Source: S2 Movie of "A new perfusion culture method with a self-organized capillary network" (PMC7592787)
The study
The authors grow human umbilical vein endothelial cells (HUVECs) in fibrin gel in a glass-bottom dish split in two by a glass separator, with lung fibroblasts in gel at the dish edge. Over about a week the HUVECs organise themselves into a capillary network. The gel is then cut on both sides to make an inlet and an outlet, and liquid is added to one side only, so that a difference in liquid level provides static pressure without a pump.

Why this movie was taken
It is one of the tracer tests of the method. Human whole blood from a volunteer, diluted in EGM-2 culture medium (20-fold in the caption, 10-fold in the methods), was loaded on one side of the well. This is a single brightfield view with no fluorescent marker; the small round or oval cells are red blood cells. The movie is described as real time, but the frame interval is not given and the frames carry no clock or scale bar.

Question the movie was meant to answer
What do red blood cells do inside the self-organised network when a pressure difference is applied?

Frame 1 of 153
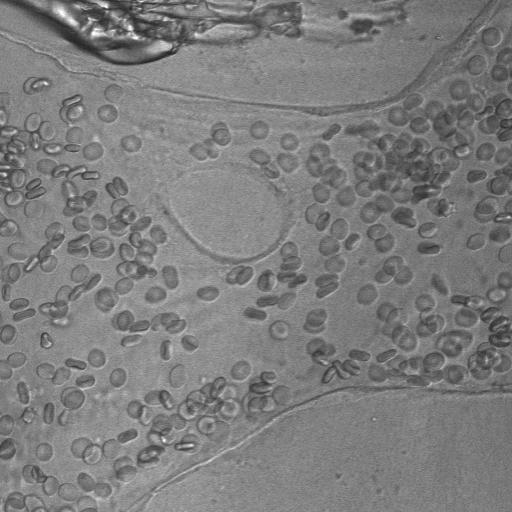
Human endothelial cells have built a hollow vessel in fibrin here, and diluted whole blood now fills its lumen. The thin lines bounding the channel are probably the endothelial lining seen edge-on against the gel. The rounded, cell-free island is probably a pillar of matrix that the lumen divides around, as at a branch point, though one view cannot prove that it spans the full depth. Taking a human red cell as about 7–8 µm across, the vessel is roughly 120 µm across at the island, leaving one passage about 60 µm wide and another only about 15–20 µm wide. Both are wider than a true capillary, so cells need not squeeze through in single file.

With no heart or pump, the difference in liquid level should push plasma and medium through any open path, carrying the red cells along. The test is whether the lumen is continuous, how flow splits at the island, and whether the wall retains cells.

Red cells already occupy both sides of the island and both passages around it, while the surrounding gel looks free of them, so the wall appears to hold at this point. They appear as discs face-on and rods edge-on, in many orientations, with overlaps and possible short stacks. Most outlines are crisp, which fits slow flow or a short exposure; one frame cannot show speed or direction.

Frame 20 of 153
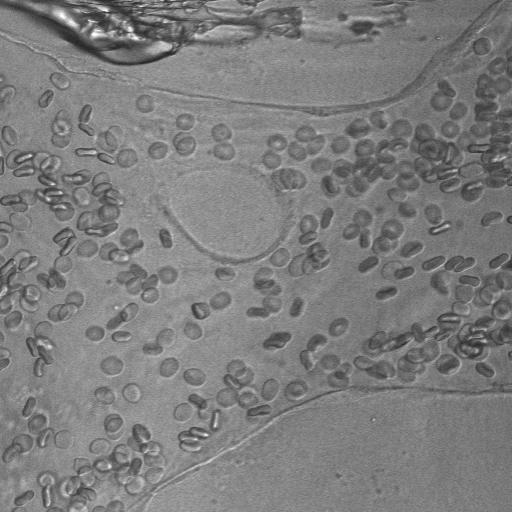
The red cells are being carried through the lumen, which answers the first part of the test: the channel is open and conducts flow without a pump. Cells followed from frame to frame all drift one way, from the side that was most crowded at the start, past the island and on toward the other side, and their arrangement is completely replaced over the interval.

Flow is very uneven. Mid-stream cells in the wide passage travel about three cell diameters every frame, while those in the narrow passage advance well under one. A small stack of discs nearly stalls against the island's shoulder, shifting less than half a diameter over the last five frames, as expected where a stream divides. Cells keep mixed orientations, which fits gentle, low-shear flow.

One tapered body on the crowded side, about the size of an edge-on red cell, stays put while others pass. It could be an adherent blood cell or part of the endothelium. The walls and island hold their shape, and the gel remains free of red cells.

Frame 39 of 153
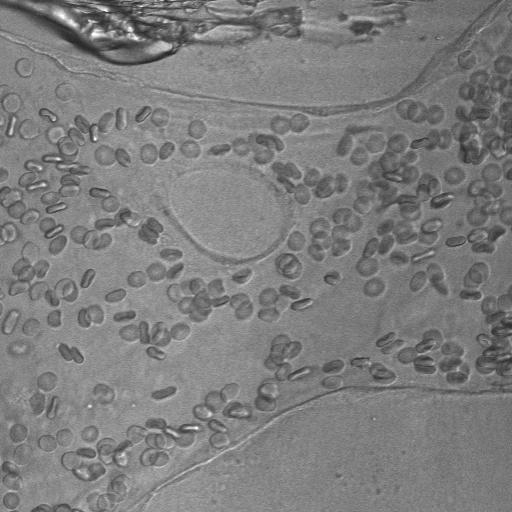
The pressure difference keeps driving red cells through the vessel toward the same side, with no sign of flow stopping or reversing. New cells replace the earlier ones throughout. Upstream of the island, they mostly travel in two streams, one heading for the island and one hugging the far wall. The sparse lane between them persists as cells turn over, as expected in laminar flow with little mixing. Those streams were probably set by branches or uneven filling upstream.

The small stack at the island's shoulder slides off within the first few frames, enters the narrow passage and comes apart into separate discs about ten frames after the interval begins. Its stall was therefore a slow spot where flow divides, not lasting adhesion, and the discs were not held together firmly as a rouleau. Other cells then settle into the same slow spot.

By contrast, the tapered body keeps both its place and its angle, and seems to tilt only when cells overlap it. It is probably anchored to the lumen's floor or roof, but its identity is unclear. The vessel wall holds its shape, and no red cells appear in the gel.

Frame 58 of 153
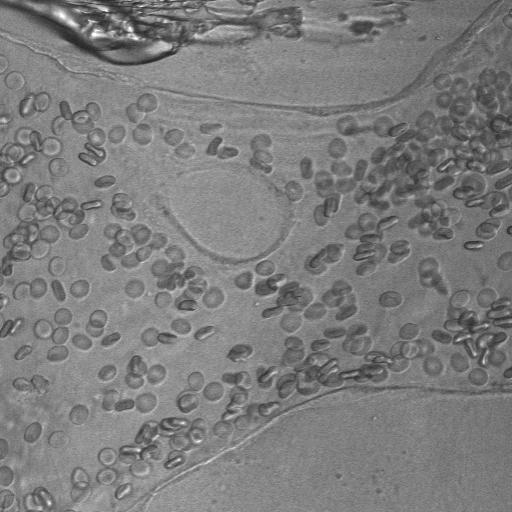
Pressure-driven flow continues in the same direction, but the red cell supply is patchy. The sparse lane upstream of the island fills partly with cells, then clears again around the tapered body, yet it stays thinner than the streams on either side at every moment. Clumps and gaps arriving from upstream therefore ride on top of a lasting pattern of unmixed streams. Meanwhile, cells overlap more densely on the upstream approach nearest the narrow passage, and more cells now occupy the wide passage.

The narrow passage probably has higher resistance. A small group at the island's shoulder creeps into it over many frames while cells in the wide passage are replaced again and again. One disc left behind at the shoulder barely moves. The crowding on the approach probably reflects a denser batch of blood or settling in slow flow, because slow flow alone does not concentrate cells that simply ride with the fluid.

The tapered body holds its place as different discs overlap it. A second dark, elongated feature near the wall of the narrow passage also stays fixed, and could be part of an endothelial cell. Neither visibly collects a growing clump, and no red cells appear in the gel.

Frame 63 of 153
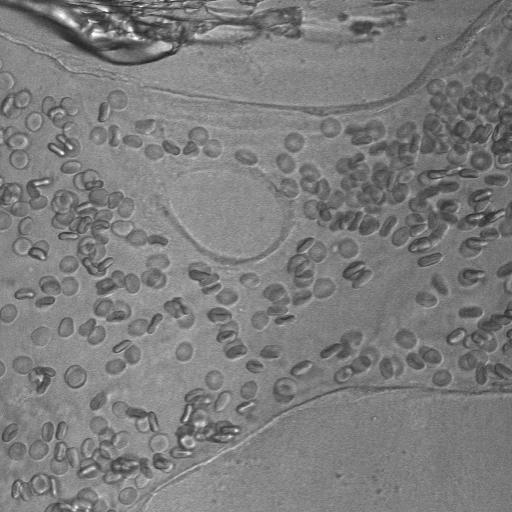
The vessel's two passages carry the same blood at very different speeds. A disc and its neighbour leaving the narrow passage advance about one and a half cell diameters during the interval. Beside the opposite wall, a loose clump in the wide passage travels more than five diameters in little more than half that time. The slow stream stays slow beyond the island, as expected in laminar flow.

A narrower or shallower passage would have a much higher resistance at the same driving pressure, although the depth is not visible. The crowd on the approach keeps moving slowly, so it is not a blockage; most of its cells probably head round the island into the wide passage, as only those nearest the outer wall lie on paths into the narrow one. One disc at the island's shoulder barely moves, probably near a stagnation point, though brief adhesion is possible.

The wall clump slides along without catching, so the lining shows no lasting capture there. The tapered body remains anchored after a disc overlapping it moves away.

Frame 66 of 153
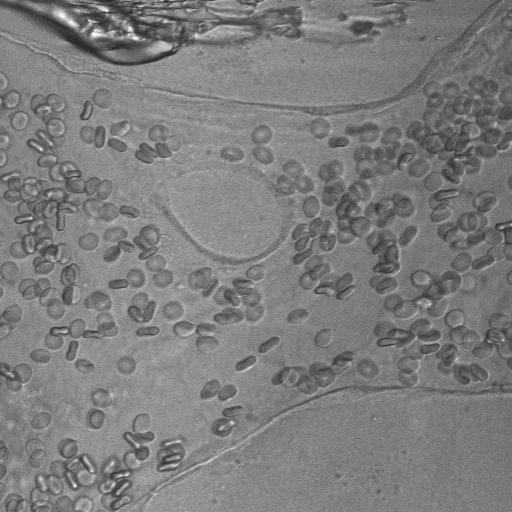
The lumen is acting as a laminar shear field, and the loose wall clump noted earlier is now pulled apart by it. A stack of edge-on red cells closest to the endothelium slides about three cell diameters, while clump members farther into the wide stream travel about six. The cells therefore separate, so any attachment between them is weak, and even the slow stack does not lodge on the lining.

The narrow passage shows a similar gradient. A disc near its outer wall advances about half a diameter, while one nearer mid-stream moves about one and a half. A group leaving it closes on cells ahead that move less than one diameter, probably because the flow slows as the lumen widens.

Upstream, red cells crowded along the wall leading into this passage hardly move, and the shoulder disc lingers. These are probably slow-flow pockets, though brief adhesion remains possible. The gel stays free of red cells.

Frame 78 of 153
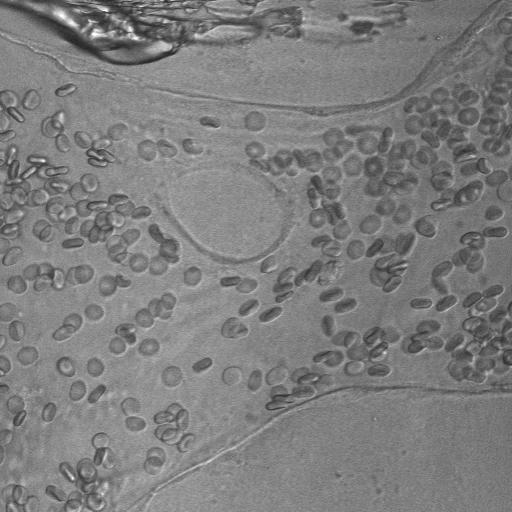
The pressure difference keeps blood moving while an uneven cell supply passes through. The stream feeding the wide passage thins to a few red cells midway through the interval, then refills from upstream. Meanwhile, cells remain crowded on the approach to the narrow passage. Patchy blood arriving from upstream probably explains the gap, since flow continues at about the same speed throughout.

The crowd itself keeps moving: cells nearest the outer wall creep forward by only about a diameter, while those deeper in the stream cover several. The disc that had lingered at the island's shoulder finally slides into the narrow passage, and new cells line up behind it, which shows slow flow there rather than lasting adhesion. One edge-on red cell accelerates by about half as it enters the narrow passage, consistent with the lumen tapering there. It overtakes a disc that hugs the outer lining, because it rides nearer mid-stream where the fluid moves faster; this is wall shear seen in two cells side by side.

A granular-looking body now beside the island could be a leukocyte, since whole blood was loaded, or overlapping red cells. The tapered body stays anchored, and the gel remains free of red cells.

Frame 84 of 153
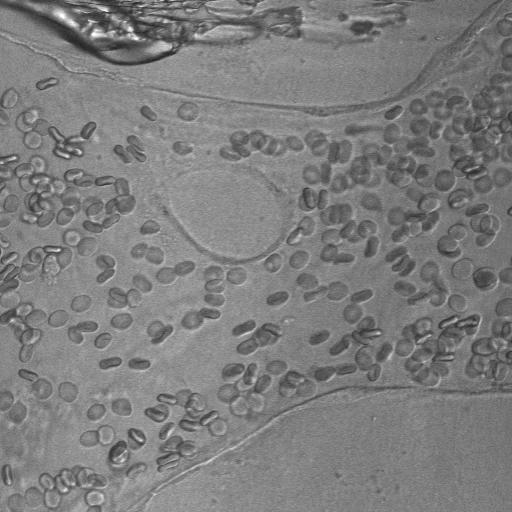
The granular body noted beside the island is probably a leukocyte. It moves downstream through the wide passage, covering roughly 14 red-cell diameters and slowing from about four diameters per frame to under two where the lumen opens out. It keeps its granular texture in every frame, whereas overlapping red cells would probably separate in such shear, although brightfield alone cannot type it. It does not visibly stop or roll on the endothelium.

The island's upstream face gives clearer evidence for a dividing stream. One edge-on red cell there shifts less than a diameter, while a small stack just below it slips around the shoulder, gains speed and joins the wide passage. This is how cells behave near a stagnation point, and it argues against lasting adhesion.

In the narrow passage, mid-stream cells advance about three diameters, but those nearer the island move one or two. A pair of discs beside the island appears to turn edge-on, probably tumbling in that shear. The tapered body stays anchored, and no red cells enter the gel.

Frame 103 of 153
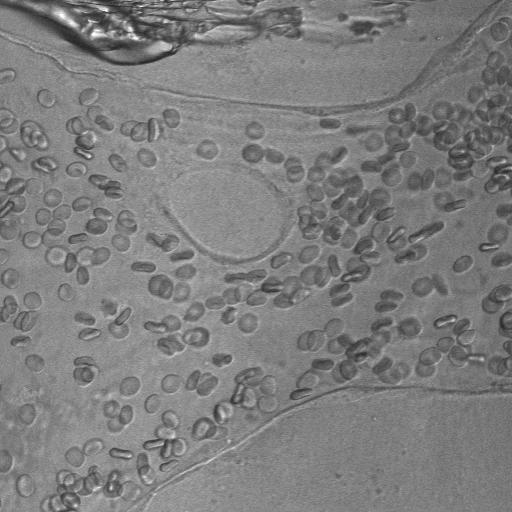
The vessel's two passages draw on the same crowded stream of red cells. The lane in front of the island empties, and the gap travels into the wide passage. The lane then refills largely from the crowd on the approach to the narrow passage. A diagonal band of cells, many edge-on and aligned with it, now runs past the island into the wide passage, probably because those cells lie on its side of the dividing streamline.

A small cluster speeds up as it enters the narrow passage, fitting a tapering lumen, then leaves with few cells behind it. Meanwhile, a red cell pair on the island's upstream face shows how cells escape a stagnation point: it slides less than one diameter in seven frames, then covers nearly three in the next five as it slips round the shoulder into the wide passage. New cells gather at the same spot. The pair lingered without lasting adhesion, much as red cells linger at branch points in microfluidic channels (PMC11480766).

The probable leukocyte is gone from its earlier position, so it did not arrest there. The tapered body remains anchored, and the gel stays free of red cells.

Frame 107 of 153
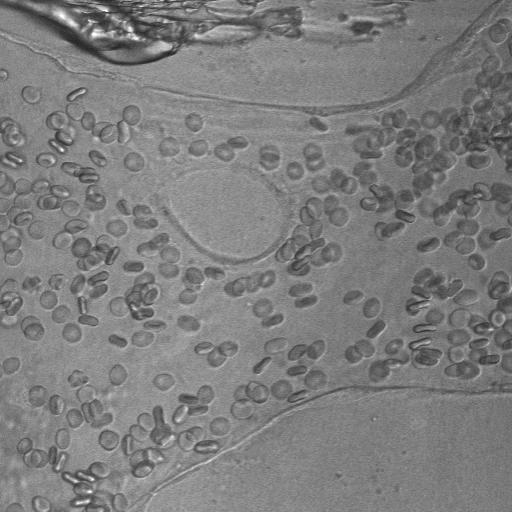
The crowded band of red cells drains into the wide passage, and its tail leaves a sparse lane beside the island before a fresh cluster arrives from upstream. This fits patchy supply under continued pressure rather than any change in the vessel.

A knobby, irregular cell about the size of a red cell can be followed through the wide passage. It covers roughly seven cell diameters and slows as the lumen broadens, keeping its outline in several views. At least one similar cell travels in the same stream. They are probably crenated red cells, which dilution or contact with glass can produce, though small leukocytes or platelet-coated cells are possible. None sticks to the lining.

The narrow passage shows a steep shear gradient: an edge-on cell beside its outer wall slides about half a diameter while a disc nearer mid-stream advances about three. The dark feature there stays fixed, and the gel remains free of red cells.

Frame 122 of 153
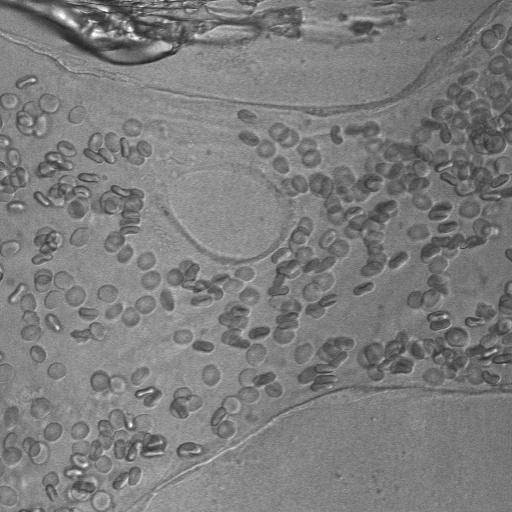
The pressure difference now drives a denser batch of red cells around the island, while a single cell in the narrow passage shows how the wall slows flow without capturing cells. The edge-on cell noted beside its outer wall stays at a similar distance from the lining, travels about four diameters and moves more than twice as fast by the end. On the way it tumbles, turning from oblique to upright across the stream and over to lie along it, which is how a rigid-looking disc responds to weak wall shear. The acceleration fits a lumen that tapers toward the island's widest point, though a shift in depth could contribute. Meanwhile, the mid-stream cells clear out ahead of it, leaving a gap before a new group enters.

The wide passage first thins, then fills with a crowded band that curves around the island's shoulder. A clump slides along the opposite wall without lodging. Downstream of the island, several edge-on cells form a short stack, possibly a small rouleau or just slow-flow alignment; dilution of plasma proteins should weaken rouleaux.

The tapered body keeps its place under passing cells, and no red cells enter the gel.

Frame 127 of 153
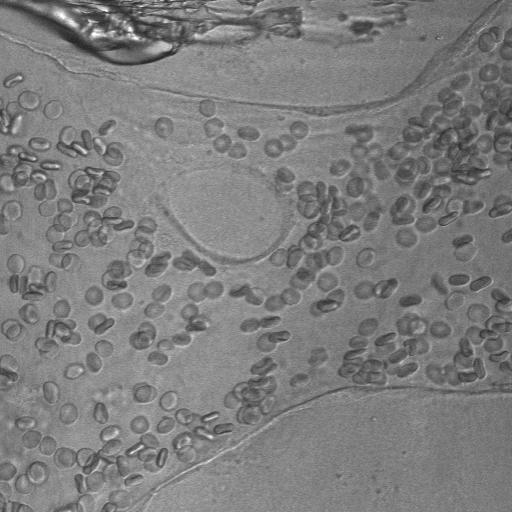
The narrow passage is now showing how lumen shear spreads blood apart. Two red cells enter the interval almost side by side: the one beside the outer endothelium, followed since earlier, travels about two diameters, while its neighbour closer to mid-stream travels more than four. Both turn from oblique to nearly face-on, which fits tumbling in a shear field, and neither sticks.

Beyond the island, a loose group of red cells drifts little more than one diameter and largely keeps its formation, as expected where the lumen widens and flow becomes slow and more uniform. The short stack seen there is no longer clearly ordered, and edge-on cells now lie at mixed angles. That favours temporary alignment over a stable rouleau, though crowding obscures identities.

One or two cells creep about half a diameter along the island's upstream shoulder, still consistent with slow flow near the divide. Cells in the wide passage are largely replaced, and the gel stays free of red cells.

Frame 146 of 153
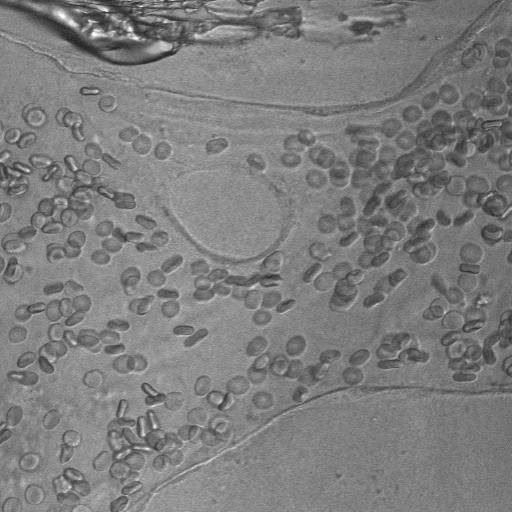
The narrow passage now shows both halves of the speed change expected when flow crosses a constriction. The red cell followed beside its outer endothelium, which sped up on the way in, now drifts out past the island about six to seven cell diameters in all. It slows to less than half its starting speed as the lumen opens, which favours a change in cross-section over a chance shift in depth. It also turns from face-on to edge-on again, probably tumbling in wall shear, and still does not stick.

Behind it, the passage runs nearly empty while cells remain crowded on its approach, and a new group has now reached the entrance. The band against the island's upstream face drains away, leaving that side sparse, and edge-on cells now line up along the shoulder of the wide passage.

A small granular, refractile clump near the anchored tapered body could be platelets or debris; its capture is not shown. No red cells enter the gel.

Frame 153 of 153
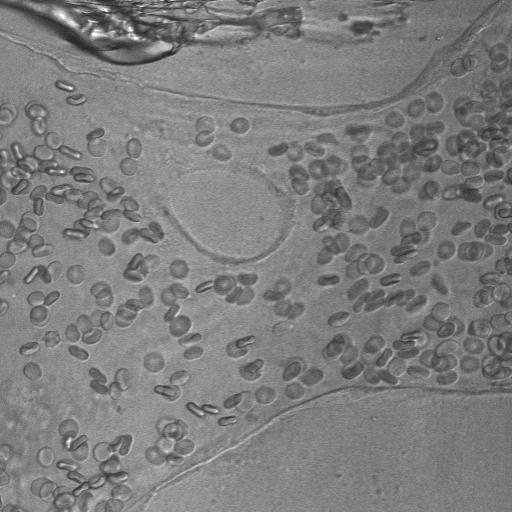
The vessel is still perfused as the movie ends, and the small granular clump seen near the anchored tapered body proves to be a passenger. It moves downstream at roughly three to four red-cell diameters per frame at first, in the fast stream, so the tapered body did not capture it; a similar granular body then crosses the wide passage and is lost in a crowd near the opposite wall, and is probably the same one. Platelets, debris or a crenated cell remain possible.

The group waiting at the narrow passage now travels through it. Mid-stream red cells advance about three to five diameters, while a disc hugging the island moves about one and a half. The cell followed along the outer endothelium drifts only about one diameter in the wider lumen beyond, and its neighbour turns from face-on to edge-on, still without sticking.

Red cells from the approach crowd refill the island's upstream face, while the wide passage turns over. Flow stays uneven and laminar without visible stoppage to the end, as expected if the liquid levels have barely equalised. The lining retains red cells, although this does not test its permeability to plasma or small molecules.

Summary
Endothelial cells have built a continuous lumen, roughly 120 µm across if red cells are 7–8 µm wide, that divides around a cell-free island of probable matrix. Times are frame numbers, as no clock is shown. Blood fills both passages at frame 1 and flows in one direction through frame 153, at a nearly constant speed and without visible stoppage or reversal.

The flow looks laminar and uneven. Mid-stream cells move about three cell diameters per frame in the wide passage (about 60 µm) but well under one in the narrow passage (15–20 µm), probably because the latter has higher resistance. Cells near the walls lag and tumble. Those at the island's upstream face linger near a dividing streamline before slipping away, one disc for more than 20 frames. Between frames 107 and 146, one cell near the outer endothelium tumbles, speeds up into the narrow passage and slows beyond it, as expected at a constriction. Supply is patchy: lanes empty and refill (58, 78, 103), but a sparse lane upstream lasts throughout between two denser streams. The two passages share a crowded approach, although most of it flows to the wide one. The walls and island hold their shape.

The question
Red cells travel through the self-organised lumen, divide around the island, move on downstream and stay inside. Direction is firm from the first frames; frames 63–66 show the speed differences, 78–96 cells escaping the dividing point, and 107–146 a cell passing the constriction. No followed red cell adheres lastingly, and none enters the gel or the island.

The movie answers the question clearly for this segment, but only partly for the network. One field cannot show inlet-to-outlet perfusion or flow in true capillaries. Without a zero-pressure control or a time scale, pressure as the cause comes from the design, and absolute speed and shear stay unknown. Retaining cells does not prove a molecular barrier.

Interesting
1. The passages may receive different shares of cells and plasma, as at branches in other microchannel networks (PMC6941945). The narrow passage sometimes runs nearly empty behind a crowded approach (146), but it carries only about a fifteenth of the flow seen in this plane and draws on the sparse outermost stream, so uneven feed alone could explain this. I am sure of uneven supply, but unsure of true phase separation. Count cells and track fluorescent beads in each passage at several pressures and haematocrits.

2. The island, about 45 by 70 µm, is far larger than the pillars of intussusceptive growth, usually up to about 4 µm (PMC10706262). It more resembles a tissue island left between vessels that merge, as in coalescent angiogenesis (PMC8669669). No red cell crosses it in 153 frames, so it is a real obstacle at the depths the cells use. Its origin is a guess. In the companion bead movie, similar islands have bright outlines that are probably endothelium. Confocal stacks with CD31 and fibrin labels would show its depth and lining, and imaging over days its formation.

3. A tapered body about the size of an edge-on red cell stays anchored upstream, at a fixed angle, as cells pass, and a dark feature stays fixed in the narrow passage. They could be endothelial nuclei or adherent blood cells. I am confident they stay put, but not of their identity. Stain CD31, CD45, CD41 and DNA, and image before loading blood.

